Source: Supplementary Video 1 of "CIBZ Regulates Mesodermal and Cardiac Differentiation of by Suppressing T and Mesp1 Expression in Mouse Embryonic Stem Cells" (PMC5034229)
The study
The authors ask whether the BTB-domain zinc finger protein CIBZ influences how mouse embryonic stem cells (RF8 line) differentiate, in particular towards heart muscle. They compare wild-type cells with cells lacking or overexpressing CIBZ. Cells are grown without LIF as floating aggregates (embryoid bodies, EBs) in rotary suspension for 5 days, then plated on gelatin-coated dishes, where they attach.

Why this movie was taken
It is one of a pair, wild type and CIBZ−/−, used to inspect live plated EBs at day 10 of differentiation for contractile activity. This file is probably the wild type; the genotype is not certain. Single panel, transmitted light (the methods mention a phase-contrast microscope and a video camera), with no fluorescent marker or stain described. Frame interval, playback speed and scale are not given, and there is no clock or scale bar.

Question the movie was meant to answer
Does any part of the plated EB move by itself, and if so where, over how large an area, and with what rhythm?

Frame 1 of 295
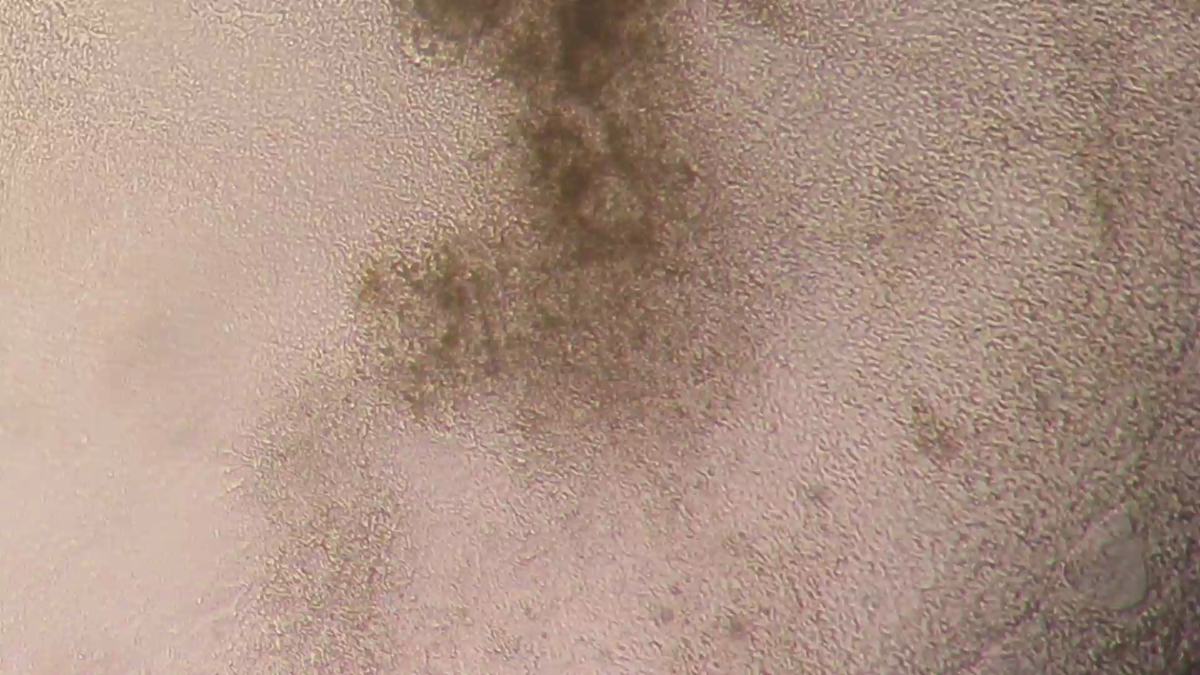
This embryoid body has attached and spread into a continuous sheet of differentiating cells around remnants of its original aggregate. The thickest, probably multilayered tissue blocks the most light and forms the dark, lumpy ridge. Around it, closely packed outgrowth gives a granular texture, and on one flank the layer appears much thinner or lies out of focus. A smooth-edged, rounded clear structure in the outgrowth may be a small fluid-filled cyst, which embryoid bodies often form.

Without LIF, mouse ES cells leave pluripotency and aggregates generate derivatives of all three germ layers. In other studies, some mesoderm becomes cardiomyocytes by about days 7 to 10. These immature cells can fire spontaneously: membrane currents and calcium release from internal stores trigger action potentials, calcium drives actin–myosin shortening in sarcomeres, and gap junctions spread excitation so that a patch beats together, tugging passive neighbours.

The experiment asks whether such a functional patch exists here, as a readout of how CIBZ affects cardiac differentiation. Unstained morphology cannot identify cardiomyocytes, and one still cannot show whether the tissue is relaxed, contracting or quiescent. This frame is therefore the positional reference: local, repeated, reversible displacement would indicate beating, whereas a uniform shift of everything would suggest stage or medium movement.

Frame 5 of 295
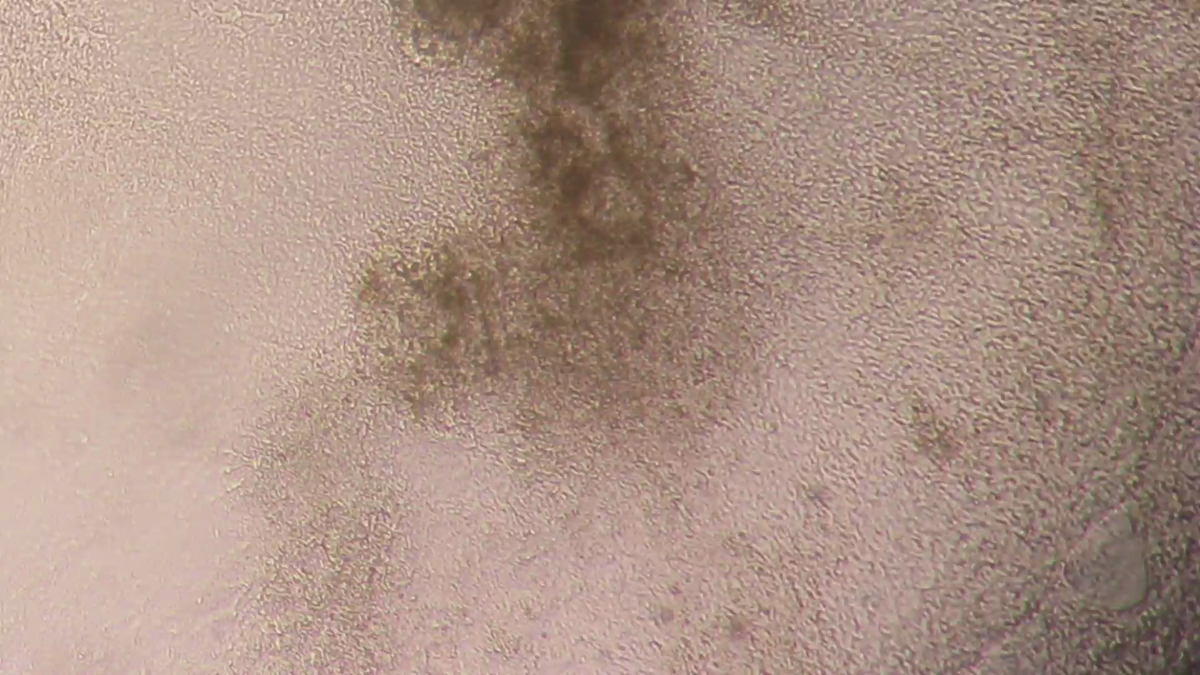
The embryoid body shows no detectable contraction over this interval. The thick ridge, the paired streaks in its side lobe and the granular outgrowth keep their positions relative to one another, and the possible cyst keeps its outline. The slight softening of fine texture in the ridge comes without displacement, so it is more likely video compression than cells shortening.

This stillness does not show that the tissue lacks cardiomyocytes. Five frames probably span only a fraction of a second at ordinary video rates, although the true interval is unknown. In other ES-derived cultures, spontaneously beating patches spend part of each cycle relaxed, while pacemaker currents and calcium cycling slowly bring the membrane back to threshold. A patch here could be in such a pause, beating too weakly to move the tissue visibly, lying outside the field, or absent. The unchanged positions make a useful resting baseline, but say nothing yet about rhythm.

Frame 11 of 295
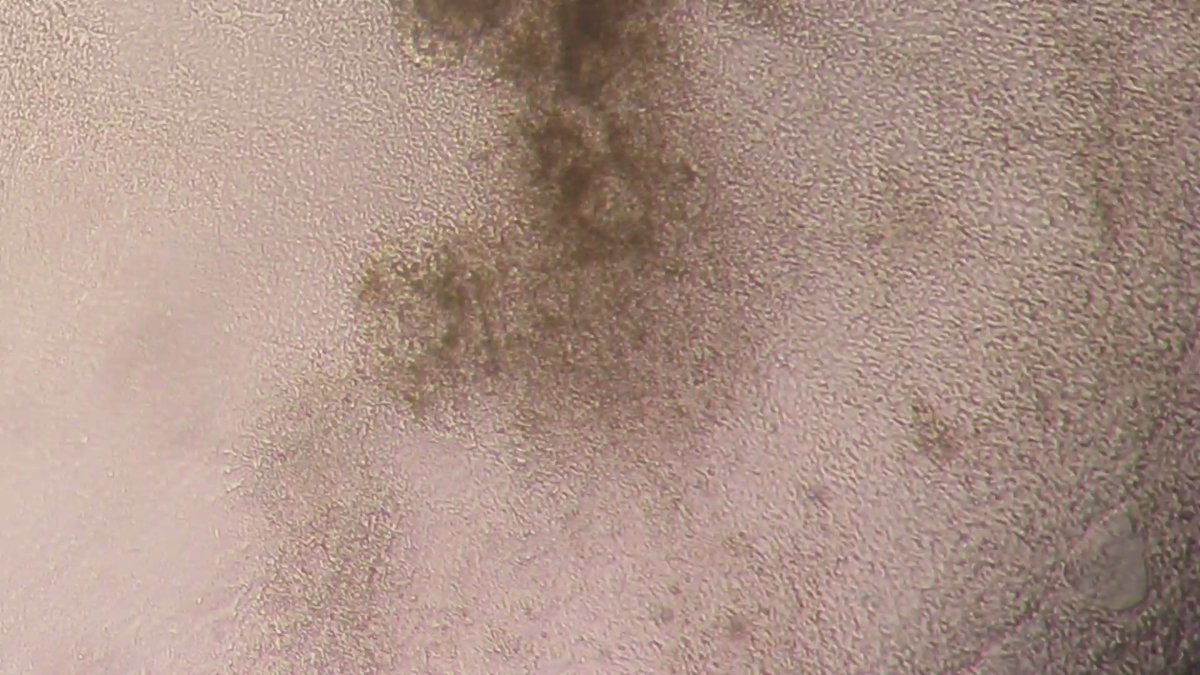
The embryoid body rests for most of this interval, then a patch of cells starts to shorten at its very end. On the slope where the ridge thins into the granular outgrowth, neighbouring cells begin to draw together in the last frame, by only about a hundredth of the width of the ridge's pale rounded area. The dense clump, side lobe and possible cyst stay where they are, so this is a local pull and not a shift of the dish.

The likely cause is the onset of a twitch: an action potential lets calcium into immature cardiomyocytes, stores release more, and myosin starts to pull on actin. In mouse embryonic heart cells at the stage when beating begins, calcium release from internal stores is the main pacemaking source (PMC5789715), so a long rest followed by an abrupt start is expected. Nothing here reports calcium or voltage, and heavy compression of the preceding frames leaves the exact first moment uncertain. Whether the movement reverses will decide if it is a beat.

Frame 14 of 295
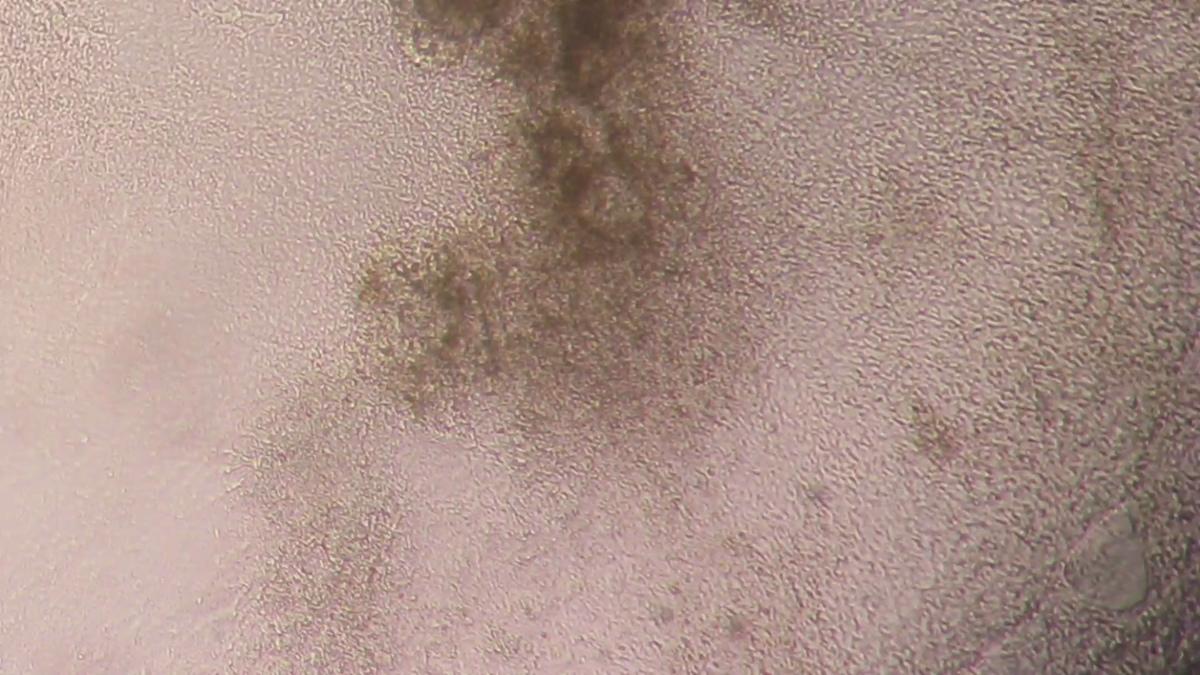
The patch on the slope below the ridge reaches full shortening, then starts to let go. Cells there converge quickly and are closest together at about frame 13, displaced by roughly one fortieth of the width of the ridge's pale rounded area. Some move away from the ridge and others towards it, so they meet within the slope itself. The dense lower border of the pale area is tugged along, while the side lobe, dense clump and possible cyst barely move.

Inward movement from opposite sides is what a contracting group of cells should produce, and compression or a moving dish would not. The apparent regrouping of cell texture on this slope is the cells themselves changing place. Cardiomyocytes are the likely source, with calcium-driven sarcomere shortening pulling passive neighbours, although unstained cells cannot be identified. The movement is very small, probably because few cells contract and the surrounding layers and dish adhesions resist them.

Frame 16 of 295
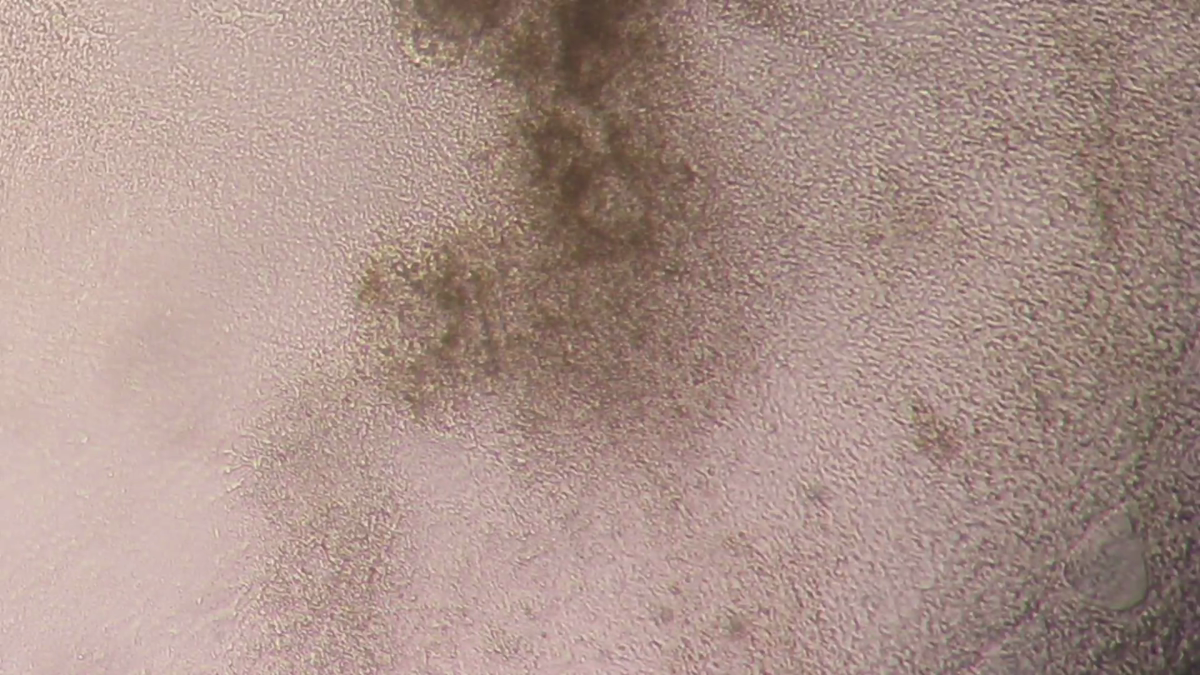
The patch on the slope is relaxing. Its cells, drawn together around frame 13, move back apart, and by frame 16 they have recovered almost half of their displacement. The dense border beneath the pale rounded area is released with them, while the side lobe's paired streaks, the dense clump and the possible cyst remain essentially still.

Return along the same path gives the movement the out-and-back form of a twitch. In cardiomyocytes, pumps and the sodium–calcium exchanger clear calcium from the cytosol, myosin lets go of actin, and elastic structures inside and around the cells restore their length. Recoil of stretched neighbours, matrix and dish attachments probably helps here. The release is slower than the pull, as usual when shortening is triggered abruptly but depends on calcium removal to end. Thus a contractile patch exists on this slope; one cycle does not yet give a rhythm.

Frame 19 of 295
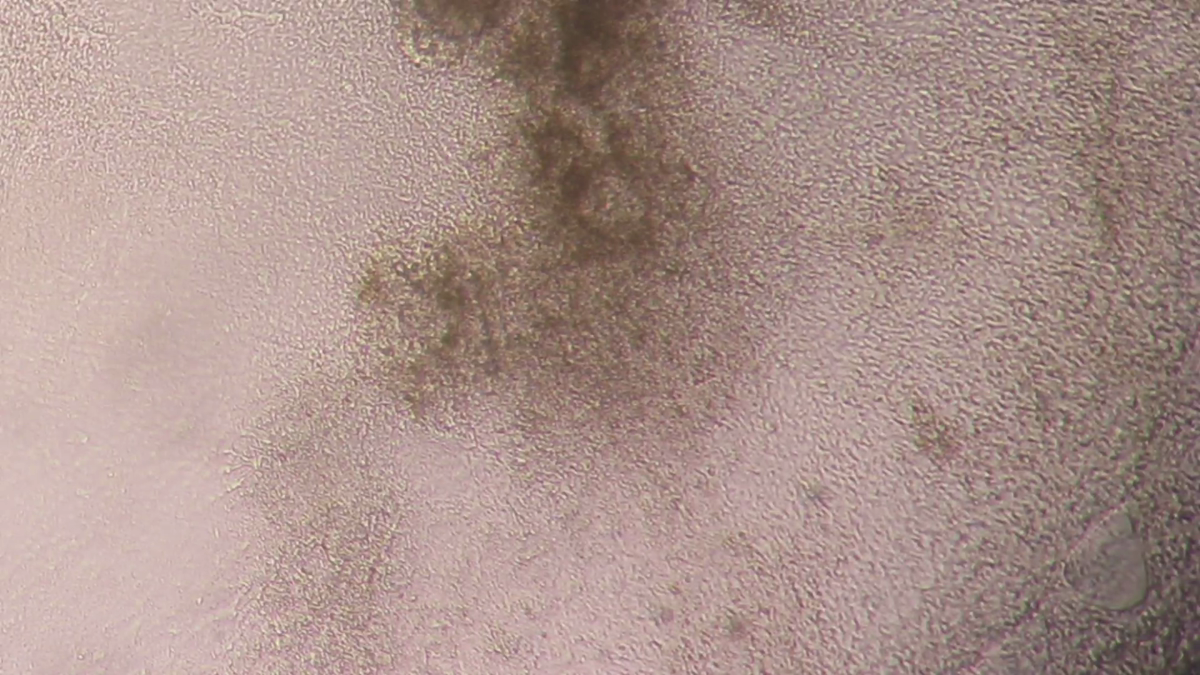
The patch on the slope completes most of its relaxation. Its cells have about two fifths of their peak displacement left at frame 17 and less than a fifth by frame 19, so they are nearly back in their starting positions. The side lobe's paired streaks, the dense clump and the possible cyst again show no matching movement.

From its start near frame 11 the whole excursion takes roughly ten frames: a rise of about three and a fall of about six or seven. That asymmetry fits a cardiac twitch, with fast recruitment of cross-bridges by calcium and slower relaxation as calcium is cleared. The tissue returns to its original shape, which argues against cell migration, detachment or a lasting rearrangement. The contracting cells form a patch a few times the width of the ridge's pale rounded area, and most of the embryoid body takes no active part. Repetition at the same place would establish spontaneous beating.

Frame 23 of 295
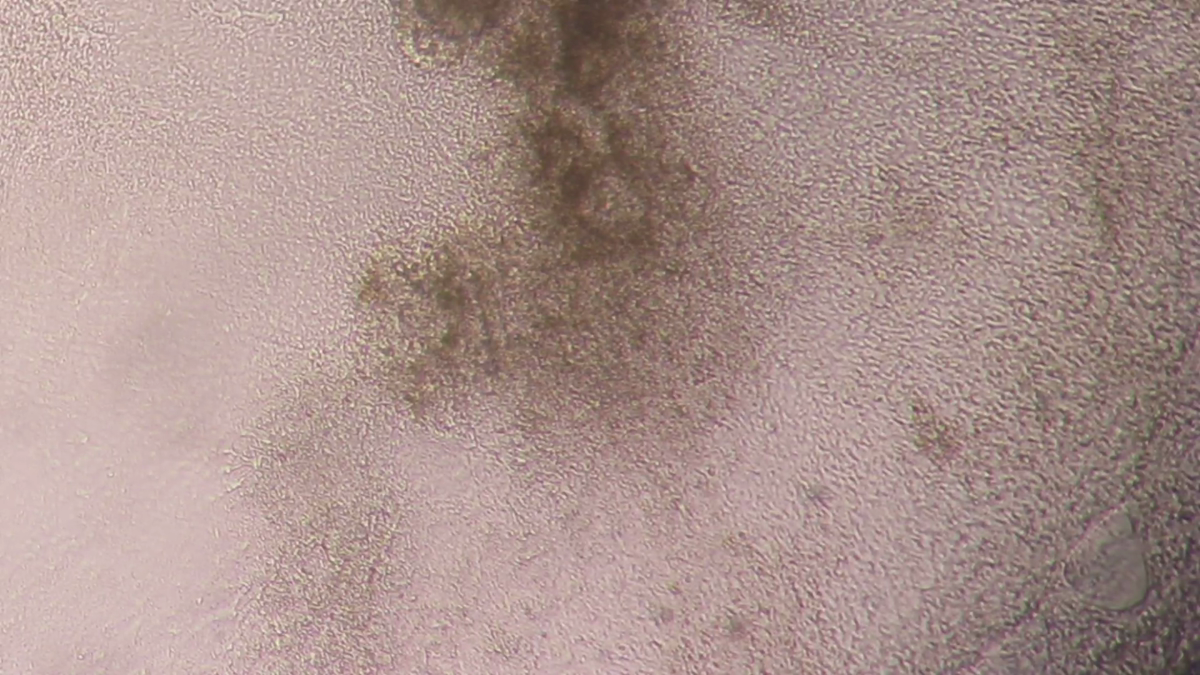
The patch on the slope settles to rest after its first twitch. The last traces of displacement fade over frames 20 to 23, and the cells return to the spacing they had before shortening. The outgrowth beyond, with its small dark speck and dense clump, keeps its place, as it also did during the twitch itself.

Any cardiomyocytes in the patch are probably in the resting part of their cycle: cytosolic calcium low, few cross-bridges attached, and a slow drift of membrane potential or store refilling preparing the next discharge. None of this is visible in an unlabelled view. The stillness of the distant outgrowth during the beat is informative too. The contractile force is absorbed within a short distance by the multilayer, matrix and adhesions to the gelatin-coated dish, so landmarks far from the slope would miss a beat of this strength.

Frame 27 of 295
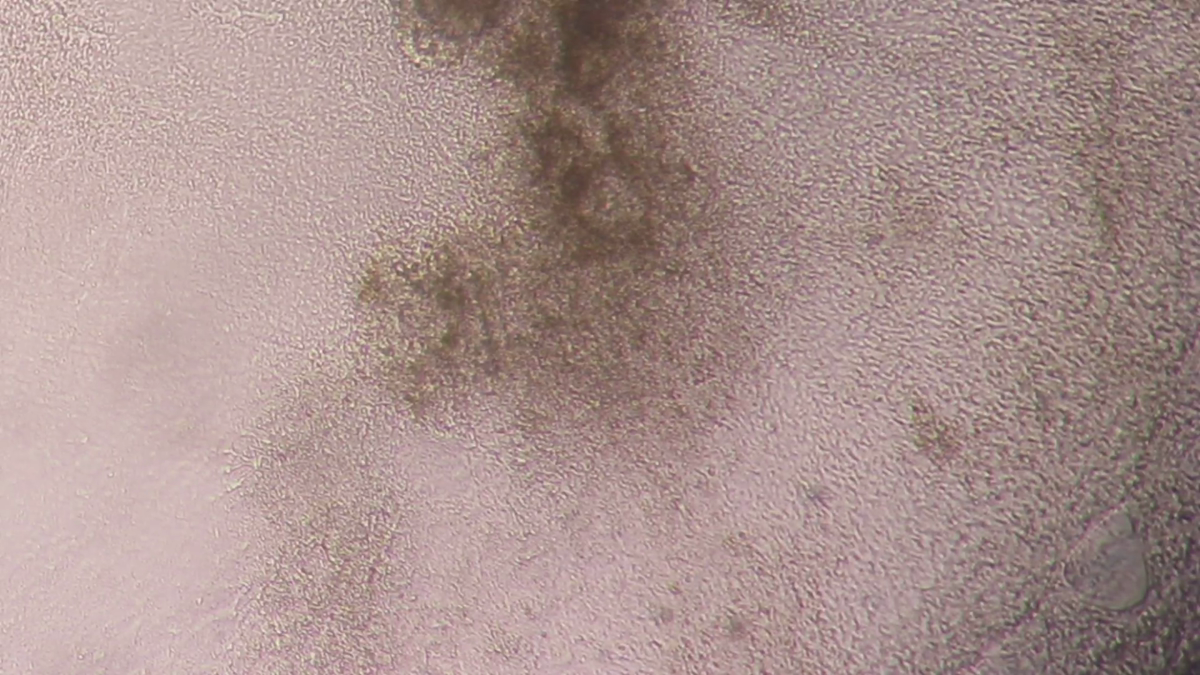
The contractile patch on the slope is at rest. Its cells hold the positions they regained after the twitch, and the dense knot, pale rounded area and side lobe likewise keep their spacing. Grain between the lobe and the ridge flickers without direction, unlike the coordinated inward pull seen at frame 13.

This is a pause in a tissue that has already shown it can contract. During such a pause immature cardiomyocytes usually depolarise slowly or cycle calcium through their stores until one group reaches threshold and triggers the rest. The patch appears fully relaxed, with no residual drift, so resting tension in the slope is steady. The pause is already longer than the twitch that preceded it, but one beat cannot set a rhythm.

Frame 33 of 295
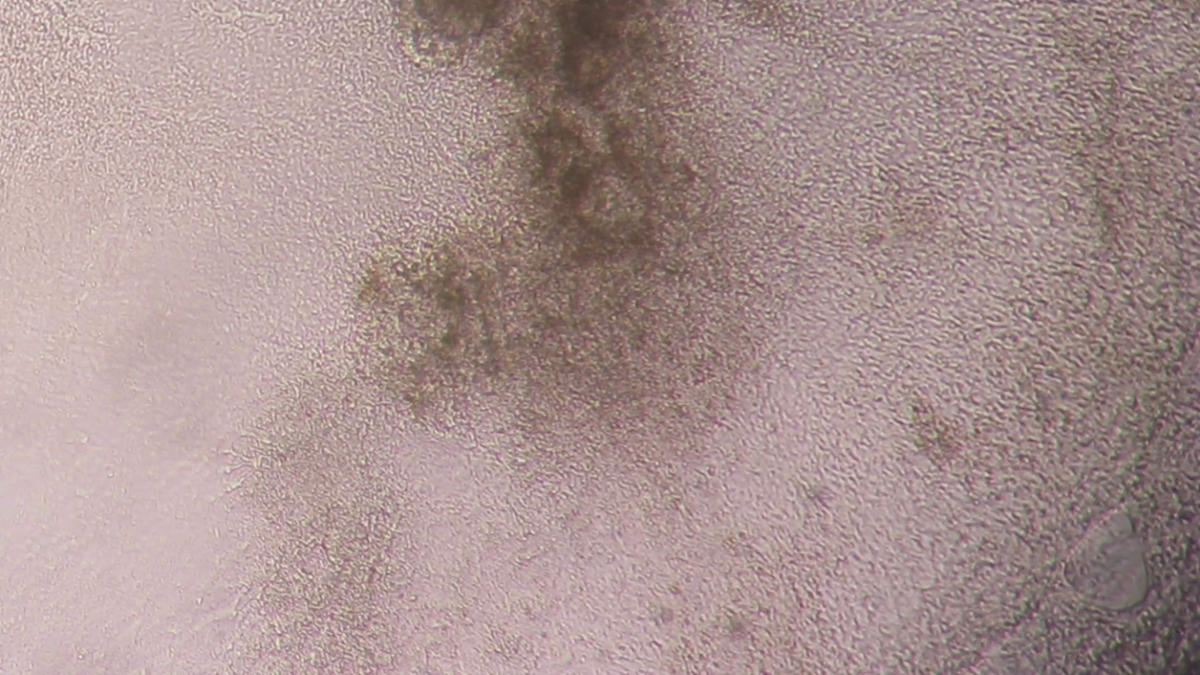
The contractile patch on the slope remains relaxed. Neither its cells nor the dense border below the pale rounded area move, so the resting period after the first twitch continues. The dense knot in the ridge looks slightly different in sharpness, but it does not shift, and it lies beside the patch, not within it.

Similar changes in sharpness occur in distant, passive outgrowth, so the knot's appearance probably reflects video compression and says nothing about contraction. The beating cells and the thickest tissue are therefore not the same: the patch occupies the thinner slope next to the ridge core. Cardiomyocytes in embryoid bodies arise in local groups of mesoderm among many other cell types, which could explain so restricted a site. If those cells pace themselves, membrane depolarisation and calcium cycling are probably building towards another discharge.

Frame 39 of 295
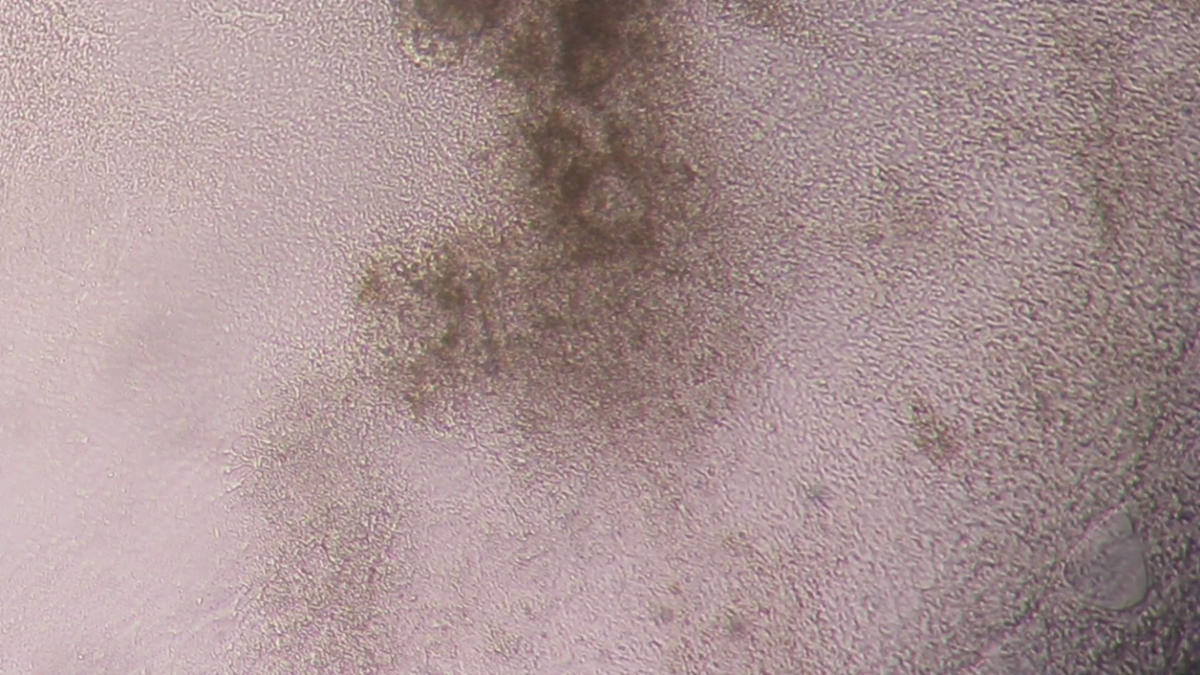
The contractile patch stays at rest on its slope. No inward pull develops there, and the outgrowth beyond the ridge, including the dense clump, the fainter cell patch and the darker band farther out, also keeps its spacing. The differences between frames are scattered changes of grain without common direction.

The patch has now been still for more than twice as long as its twitch lasted. A long relaxed phase relative to a short contraction is normal for slowly paced cardiac muscle, because sodium and calcium channels must recover, stores must refill and pacemaker depolarisation must reach threshold. The outgrowth's steadiness means that its adhesions hold it under constant tension, without a second active area that pulses independently. The next beat, if the same cells generate it, should deform the same slope in the same direction.

